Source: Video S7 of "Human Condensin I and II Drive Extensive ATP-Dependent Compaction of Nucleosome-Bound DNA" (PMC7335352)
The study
The authors purify recombinant human condensin I and II and watch, by TIRF microscopy on DNA curtains, what they do to single λ-DNA molecules (48.5 kb). There are no cells here.

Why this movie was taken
It tests condensin I on DNA carrying nucleosomes. One λ-DNA is tethered at one end to a lipid bilayer at a chromium barrier (towards the top) and stretched by buffer flow, so its free end points down. Green is DNA stained with YOYO1; magenta is ATTO647N-labelled nucleosomes (Xenopus histones, about 3 to 4 per DNA on average). Condensin I is unlabelled and cannot be seen; it is flowed in at 37 °C, in buffer with ATP as in the standard assay. Layout: the narrow strip left of the white line is the molecule itself; to the right is its kymograph, with position vertical and time running left to right. Scale bars: vertical 2 µm, horizontal 60 s. No clock is printed.

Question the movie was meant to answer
What happens over time to the length and signal of nucleosome-bound DNA when condensin I is present, and where are the nucleosomes before, during and after any change?

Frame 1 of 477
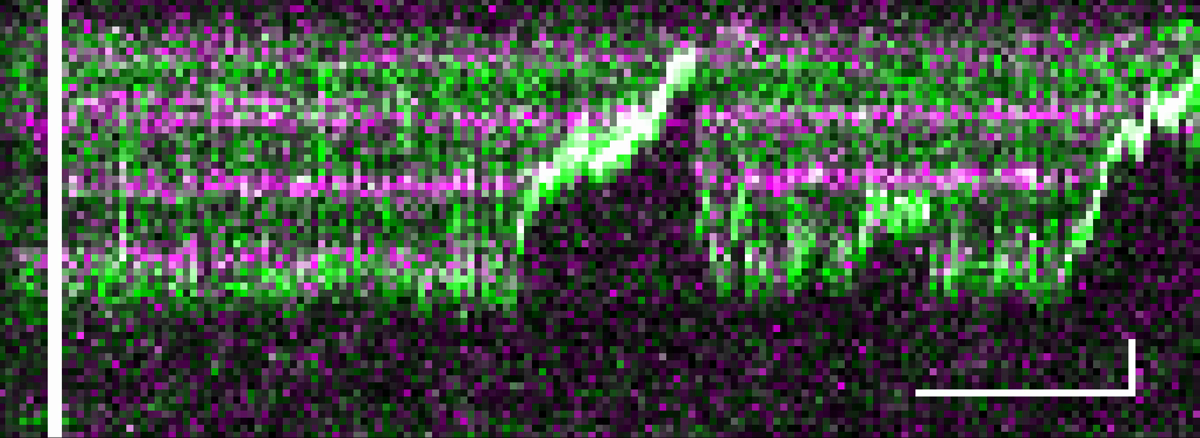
Human condensin I is an ATP-driven motor: its SMC2–SMC4 ATPase pair, kleisin CAP-H and HEAT-repeat subunits CAP-D2 and CAP-G grip DNA and, in other single-molecule work, reel it into loops, as it is thought to do when building mitotic chromosomes. Its natural substrate is chromatin, so this experiment asks whether histone octamers, each wrapping about 147 bp, block it, are evicted or pushed along, or are gathered up with the DNA. Since condensin is unlabelled, its activity must be inferred from the DNA's free end drawing toward the tether and YOYO1 signal concentrating.

At the start the molecule is uncompacted. Flow holds it out to roughly 10 µm of its ~16 µm contour length, with YOYO1 spread thinly and no dense cluster. The early kymograph resolves ATTO647N at four places: one near the tether, a close pair about 0.6 µm apart at upper mid-molecule, one at lower mid-molecule and one near the free end. That makes probably five nucleosomes. They hold steady positions, so these nucleosomes are not visibly sliding; the free end merely jitters, as expected of a thermally fluctuating polymer under weak tension there. Condensin may be absent, or bound without net compaction. The kymograph already displays the whole run, including later shortening, which the molecule itself has yet to undergo.

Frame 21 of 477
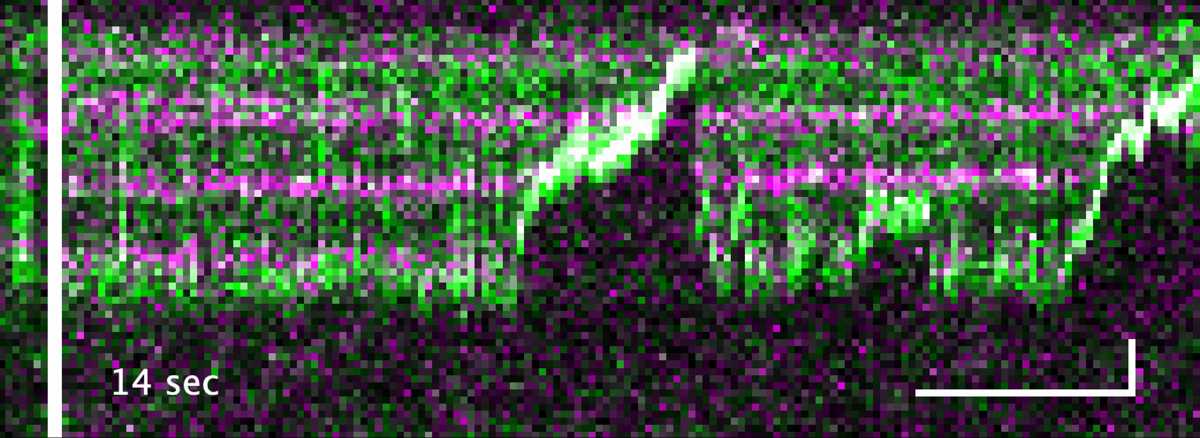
The DNA stays uncompacted through the first 14 s on the movie's clock. Flow still holds its free end about 10 µm from the tether, and no YOYO1 cluster has formed. At 14 s the half toward the free end brightens into a thin line, but this is not condensin reeling in DNA: the signal spreads along the molecule and the end has not retreated. The kymograph shows the same streak lasting about one time point. Most likely a thermal fluctuation briefly brought this loosely held stretch closer to the surface, where TIRF excites YOYO1 more strongly.

The ATTO647N bands keep their positions over the matching part of the kymograph, so the nucleosomes show no sliding or loss, though single snapshots are too noisy to follow each one. Condensin I may not yet have arrived, or may be bound without a productive grip; being unlabelled, it cannot be placed in either state.

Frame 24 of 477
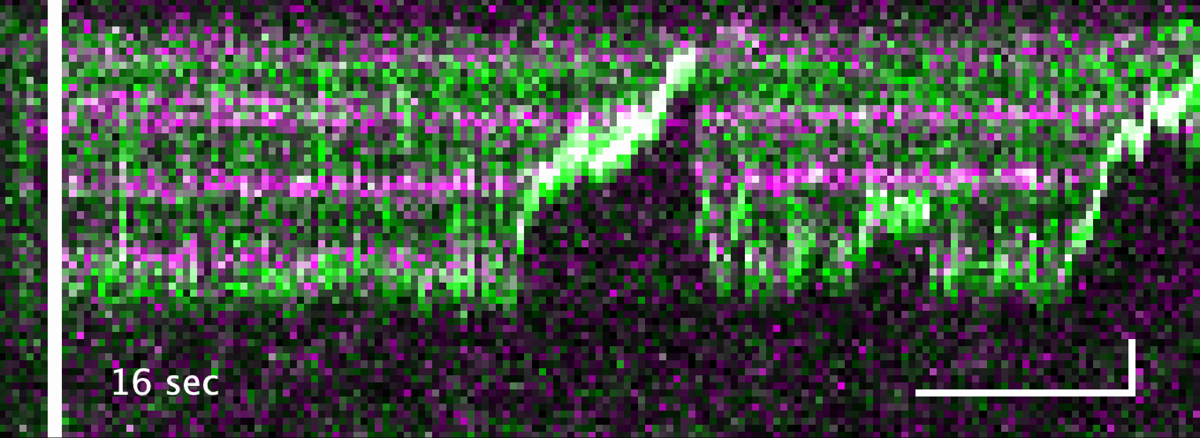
The DNA has relaxed back to its dim, spread-out state within about 2 s, so condensin I has made no lasting compaction. The bright stretch toward the free end is gone at 16 s, and its YOYO1 signal has not gathered into a cluster or moved toward the tether. A condensed segment held by the motor should stay bright and keep the end drawn in. This quick reversal instead fits the earlier reading of a brief swing of loosely held DNA toward the surface, though a very short-lived condensin contact cannot be excluded.

YOYO1 is now so faint that this snapshot alone does not fix the free end, but the kymograph shows it still extended after the streak. The ATTO647N bands there also continue at the same positions, so the nucleosomes probably stayed bound and did not slide during the fluctuation.

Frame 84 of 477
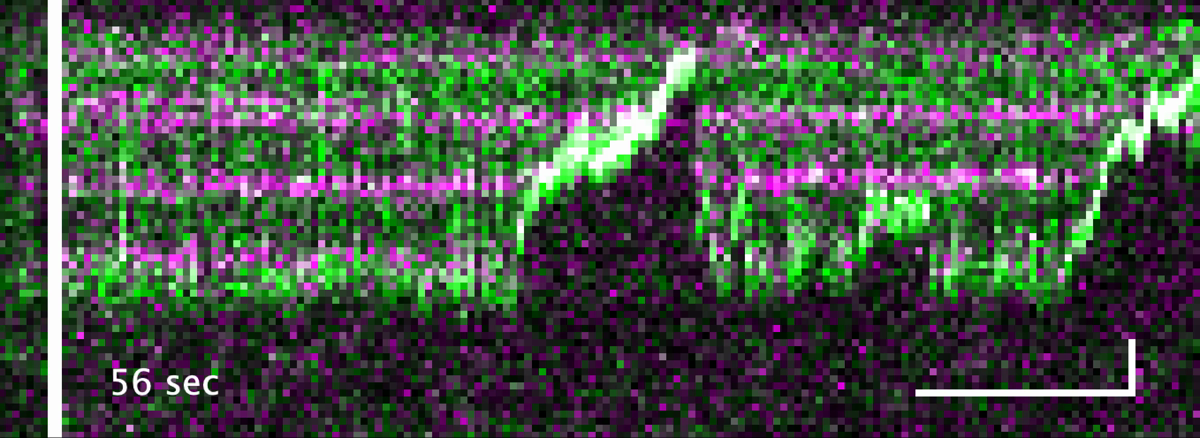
Condensin I has produced no net compaction from 16 to 56 s. The DNA's free end stays at its flow-extended position over this part of the kymograph, and YOYO1 gathers into no lasting cluster. At 48 s the stretch toward the free end brightens, but it is dim again by 56 s with no retreat toward the tether. That repeat supports the view that these flickers are polymer fluctuations rather than motor steps.

The ATTO647N bands also hold their places, so the nucleosomes neither slide nor leave detectably during these 40 s at 37 °C. That is plausible, because flow this gentle should pull well below the few piconewtons that unwrap nucleosomes in other work. It gives a useful baseline: spontaneous sliding is not apparent on this timescale. Three or four nucleosomes wrap only about 1% of λ-DNA, so they barely affect its length. The delay probably reflects waiting for condensin to arrive or load productively; the movie cannot distinguish these.

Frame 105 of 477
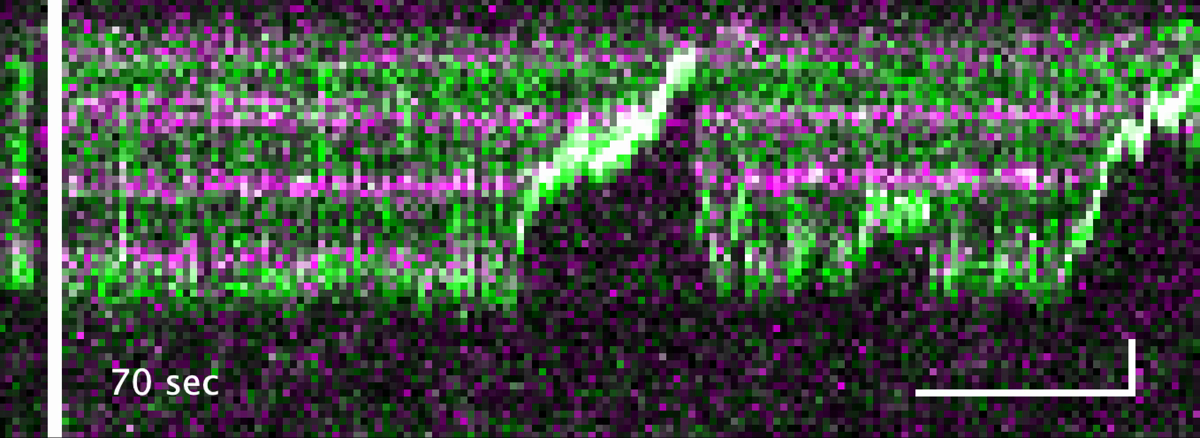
Condensin I has still not shortened the DNA by 70 s. The free end stays at its flow-extended position, about 10 µm from the tether. The molecule is dim for most of the interval, then at 70 s YOYO1 lights up along nearly its whole length. Brightening without retreat argues against reeling in, which would empty the stretch beyond a compact cluster. Probably the whole chain briefly lay closer to the surface, and this usefully outlines it as one continuous, uncompacted DNA.

YOYO1 recurs as a modest patch at the free end (58, 60, 64 and 70 s). That is expected without any motor: flow tension falls to nearly zero there, so the last stretch of DNA coils loosely.

ATTO647N signal overlaps the DNA at 70 s at the mid-molecule and free-end nucleosome positions, matching the kymograph bands. These nucleosomes therefore seem to remain bound and in place, while condensin I is either not yet loaded or not yet productive.

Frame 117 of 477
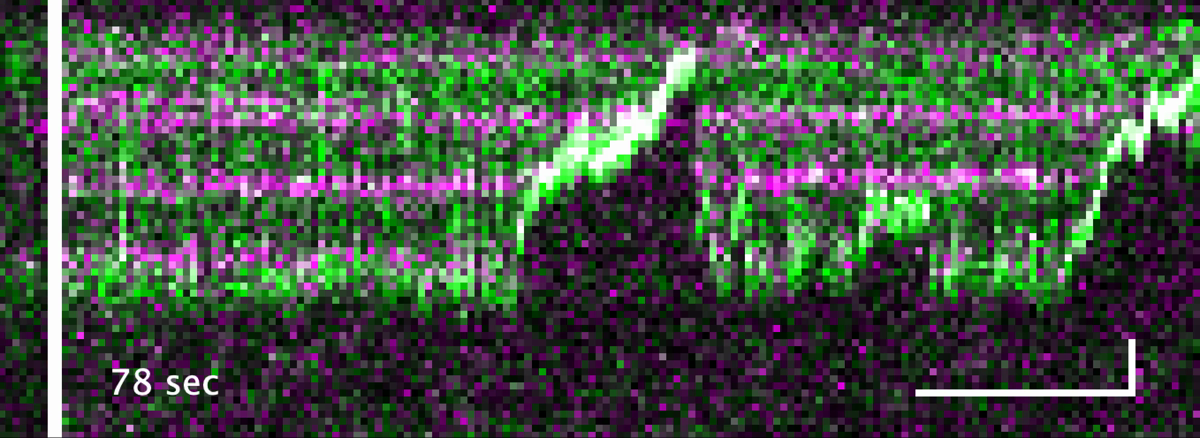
Condensin I has still not produced lasting compaction by 78 s. The whole-length brightening at 70 s is over within about 2 s, leaving only a YOYO1 patch at the free end at 72 s. That patch too is gone by 74 s, and the molecule stays dim through 78 s. The patch never travelled toward the tether, and the kymograph keeps the free end extended here. The order fits a chain swinging away from the surface, its slack end last, better than a motor releasing a loop.

The ATTO647N bands continue in place across this part of the kymograph, so the nucleosomes probably remain bound, although their signal on the molecule is nearly lost in noise at 78 s. One ATTO647N spot beside the DNA stays put whether the DNA is bright or dim. It is probably histone stuck to the surface, and should not be counted as a nucleosome on this DNA.

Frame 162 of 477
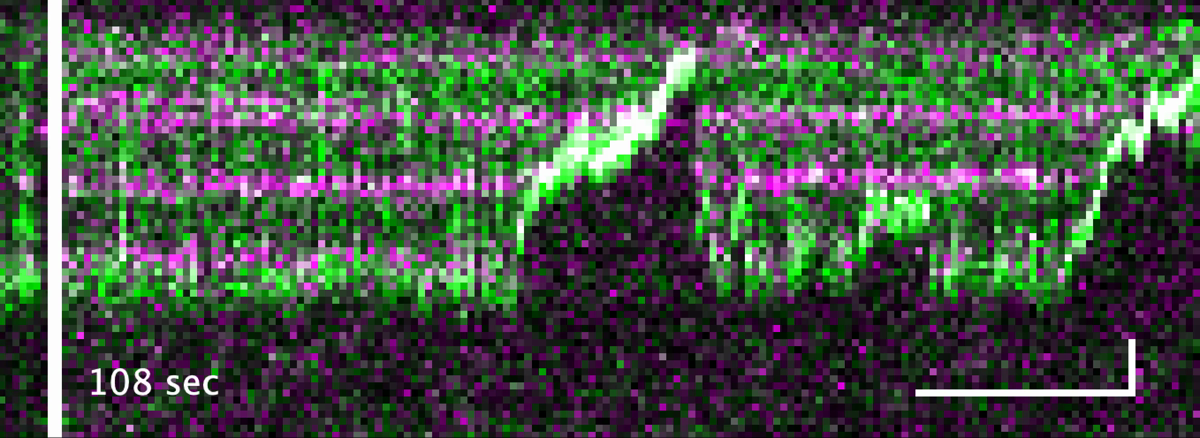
Condensin I has still not shortened the DNA by 108 s, about half a minute further on. The free end remains about 10 µm from the tether. YOYO1 brightens there at 88 and 98 s, fades by 102 s, then at 108 s lights the stretch from the lower mid-molecule nucleosome to the end, with a patch at the tip. The brightest DNA is still at the far end, whereas a motor-held cluster would have emptied the stretch beyond it and drawn the end in. Condensin might be making short-lived contacts in the slack, low-tension end, but loose-chain fluctuation explains these flickers equally well.

One ATTO647N label disappears without any compaction. The tether-facing member of the upper mid-molecule pair weakens and is at background by about 100 s, while its neighbour, 0.6 µm away, neither brightens nor moves. That argues against the two merging by sliding. Dye bleaching or histone loss would each look like this, and the movie cannot separate them, so a label can vanish here without visible condensin action.

At 108 s ATTO647N overlaps the DNA at the lower mid-molecule band, so that nucleosome appears bound and unmoved. The off-DNA spot also stays put, supporting its reading as surface-stuck histone.

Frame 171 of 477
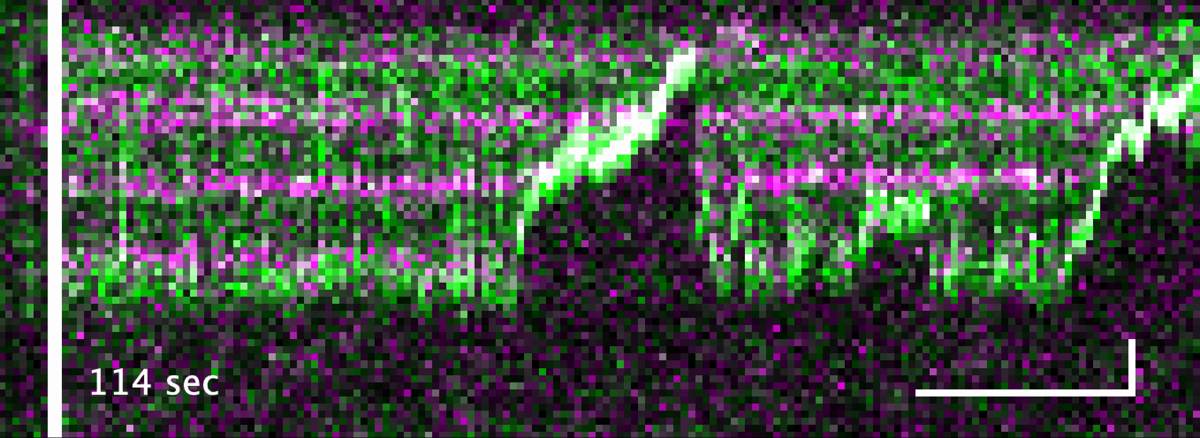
Condensin I has still not shortened the DNA by 114 s; the chain is only fluctuating. YOYO1 along the half toward the free end is bright at 108 s, shrinks to a sideways-displaced patch at the tip at 110 s, returns along much of the molecule at 112 s, and is nearly gone at 114 s. The tip, when visible, is at the same distance from the tether. λ-DNA typically relaxes within about a second in other work, so snapshots 2 s apart can look unrelated, as here. A motor reeling in roughly a kilobase per second should instead leave a cluster that persists and advances between frames.

The mid-molecule ATTO647N spot reappears at the same place at 108 and 112 s, when the DNA is bright, so this nucleosome probably stays bound without sliding. Its weakness at 114 s is within the noise, not evidence of eviction. The kymograph's first sustained retreat is about 10 s away.

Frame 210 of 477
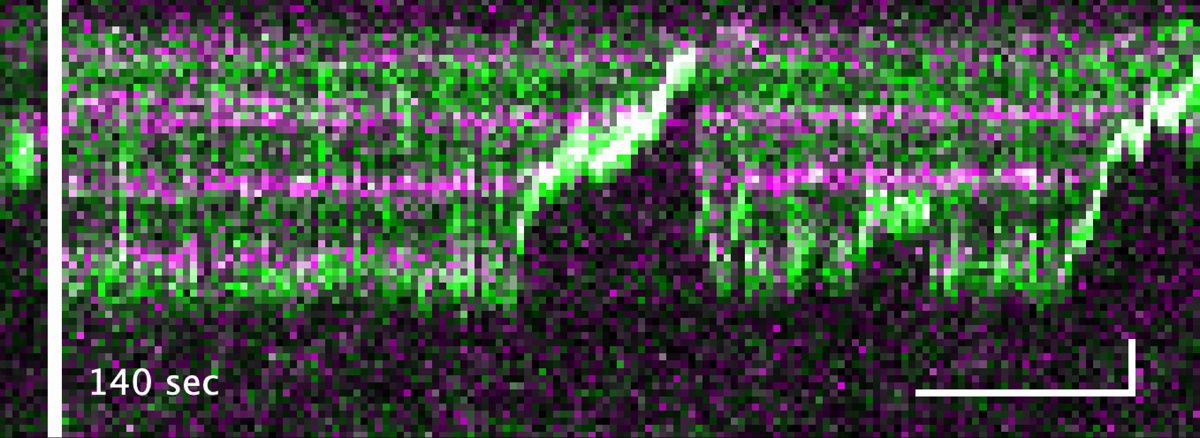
Condensin I has begun compacting the chromatinised DNA, the first sustained shortening in the run. The free end is still extended at 124 s, but by 126 s its slack DNA has gathered into a compact YOYO1 cluster that persists and moves up against the flow, with the stretch beyond it emptied. The cluster climbs fast to 130 s, then more slowly, and by 140 s the DNA is roughly half its flow-extended length. This fits loop extrusion from the low-tension end. The slowing may reflect rising tension nearer the tether: in Xenopus extract, loop growth slows as tension builds and stalls well below a piconewton (PMC7316503). Unseen motors joining or leaving could also change the rate.

The ATTO647N bands near the free end and at lower mid-molecule disappear from their old positions as the cluster passes. ATTO647N in the cluster is weak at 126–130 s, then clear from 132 s, once the cluster reaches the lower mid-molecule nucleosome. That nucleosome is therefore probably carried along with the DNA, neither blocking condensin nor being left behind; the free-end one is too dim in the cluster to follow. Whether they sit inside loops or are pushed ahead is unresolved.

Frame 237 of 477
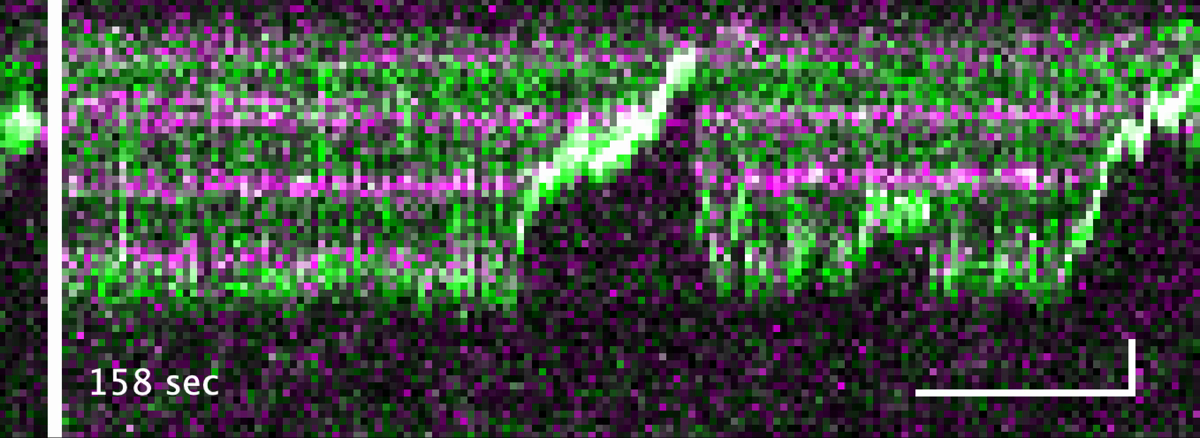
Condensin I holds the gathered DNA through a near-pause, then resumes compacting it. The YOYO1 cluster wavers about 5 µm from the tether from 140 to 152 s, without re-extending, then moves up at 154 s and reaches just under 4 µm at 158 s. This is roughly 1 µm in 6 s, or several kilobases. Holding against flow means the loops are retained even when net reeling nearly stops. Because the cluster then speeds up closer to the tether, rising tension alone does not explain the earlier slowing. Another condensin joining, a switch in motor activity, or lower drag on the more compact DNA could each contribute.

ATTO647N overlaps the cluster in most frames, most clearly at 158 s, so the collected nucleosomes probably remain aboard. The cluster has now reached the upper mid-molecule band, apparently merging with it in the kymograph. That nucleosome does not visibly halt the advance, though the nearby stuck histone spot makes colocalisation less certain here.

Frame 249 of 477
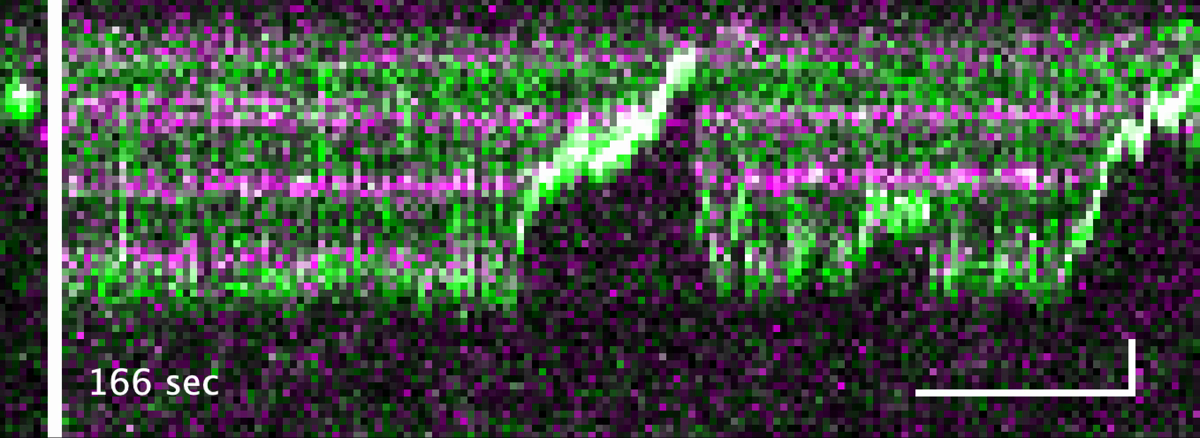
Condensin I holds its gathered DNA briefly, then reels in another micrometre, so the molecule is now shortened to just under 3 µm. The YOYO1 cluster stays just under 4 µm from the tether from 158 to 162 s, then climbs about 1 µm by 166 s. That is several kilobases in 4 s, near 1 kb per second, again faster close to the tether, so tension still is not stalling it. A switch in motor activity, or more motors working together, could explain these bursts. The dimmer cluster at 162 s recovers its brightness by 164 s, so it probably swung away from the surface rather than lost loops.

The surface-stuck histone stays put while the cluster rises past it, and the cluster still overlaps ATTO647N. This removes the ambiguity at 158 s and strengthens the case that nucleosomes travel with the DNA. The upper mid-molecule nucleosome does not stop the advance, and no ATTO647N band is left behind on the DNA's former path.

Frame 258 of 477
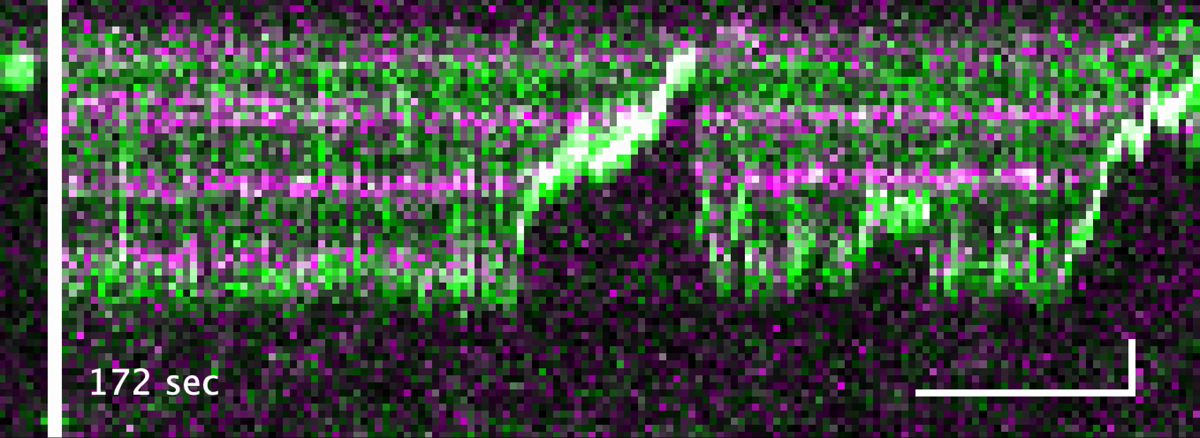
Condensin I keeps compacting and has now gathered most of the λ-DNA, probably more than 80%, into a cluster just under 2 µm from the tether. The cluster climbs about 1.1 µm between 166 and 170 s, still near 1 kb per second, then holds at 172 s. This extends the preceding burst with little sign of slowing until the last 2 s. That stop is too short to separate a motor pause from tension or crowding near the barrier. YOYO1 leaves no visible strand downstream, so the loops are held against the flow.

ATTO647N still overlaps the cluster, clearly at 168 s and more faintly by 170–172 s. That weakening is probably noise or movement out of the TIRF field, not evidence of histone loss. The cluster now reaches the tether-proximal nucleosome band, so nearly all the nucleosomes should be within or beside the gathered DNA. The surface-stuck histone remains behind, as before. The kymograph places abrupt re-extension only seconds ahead.

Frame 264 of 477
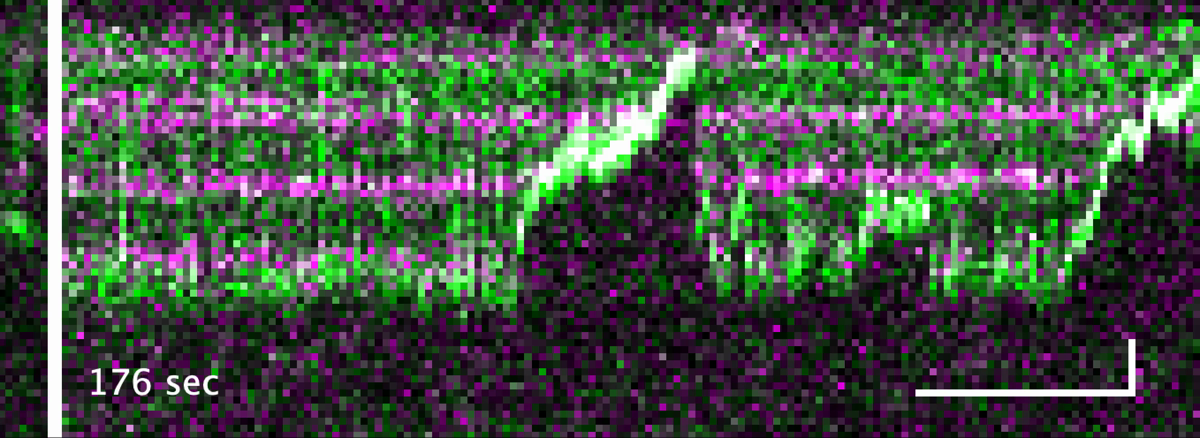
Condensin I has let go of its DNA: loops built over about 50 s are mostly released within one 2 s interval. The YOYO1 cluster is still bright and held near the tether at 174 s, with ATTO647N overlapping it, supporting the view that nucleosomes stayed aboard to the end. By 176 s the cluster is gone, dim DNA again lies along the flow, and only a small YOYO1 patch remains about 7 µm from the tether.

Such an abrupt collapse, rather than stepwise re-extension, suggests that one critical grip failed, by condensin dissociating or slipping as tension rose. Several motors releasing together is less likely, but cannot be excluded. The patch lies short of the original 10 µm end, so it may be slack DNA or a small retained loop.

ATTO647N on the molecule is too faint at 176 s to place nucleosomes, but the kymograph shows both mid-molecule bands resuming near their old positions after release. Those nucleosomes were therefore probably neither evicted nor pushed far along the DNA.

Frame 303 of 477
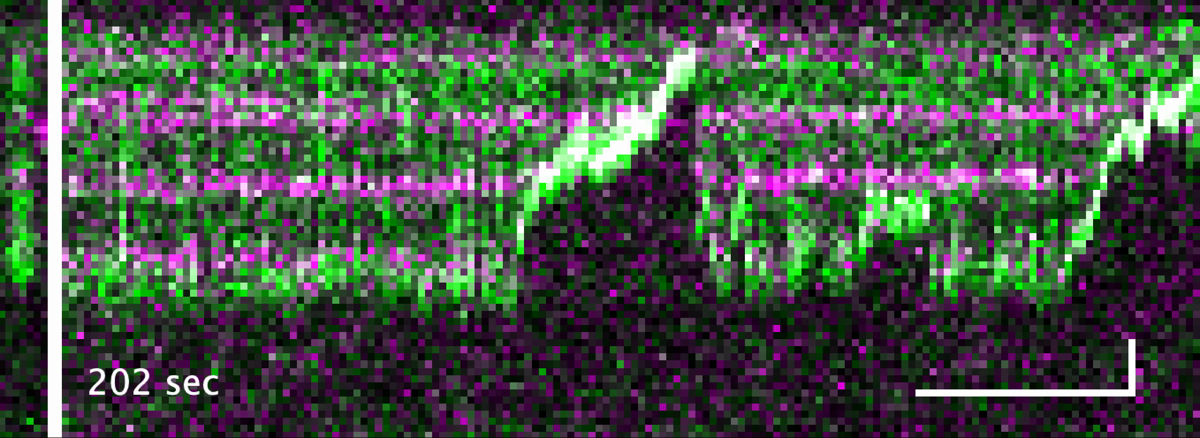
Condensin I probably makes a brief, failed attempt at compaction after the collapse, which leaves the DNA re-extended by 202 s. The remaining patch is still about 6.5 µm from the tether at 178 s, then the end runs out to nearly 10 µm by 182 s, so residual loops or slack take several seconds to clear. YOYO1 next gathers about 7.4 µm out at 186 s and 6.6 µm at 188 s. These clusters are as bright as the start of round one, with the stretch beyond emptied and the end drawn in to about 8 µm. By 190 s this is gone. No flicker in the first two minutes drew the end in that far, so a short-lived condensin grip is more likely than chain fluctuation, though two time points cannot prove it.

The extended end at 190–202 s averages slightly nearer the tether than before round one. A small residual compaction or slightly weaker flow stretch would both do this.

The lower mid-molecule ATTO647N spot reappears at 192 and 198 s within about 0.3 µm of its old position, in line with its kymograph band. This is direct support that the nucleosome survived compaction without large displacement. The free-end nucleosome band returns more weakly, so partial label loss, bleaching or greater tip motion remain possible there.

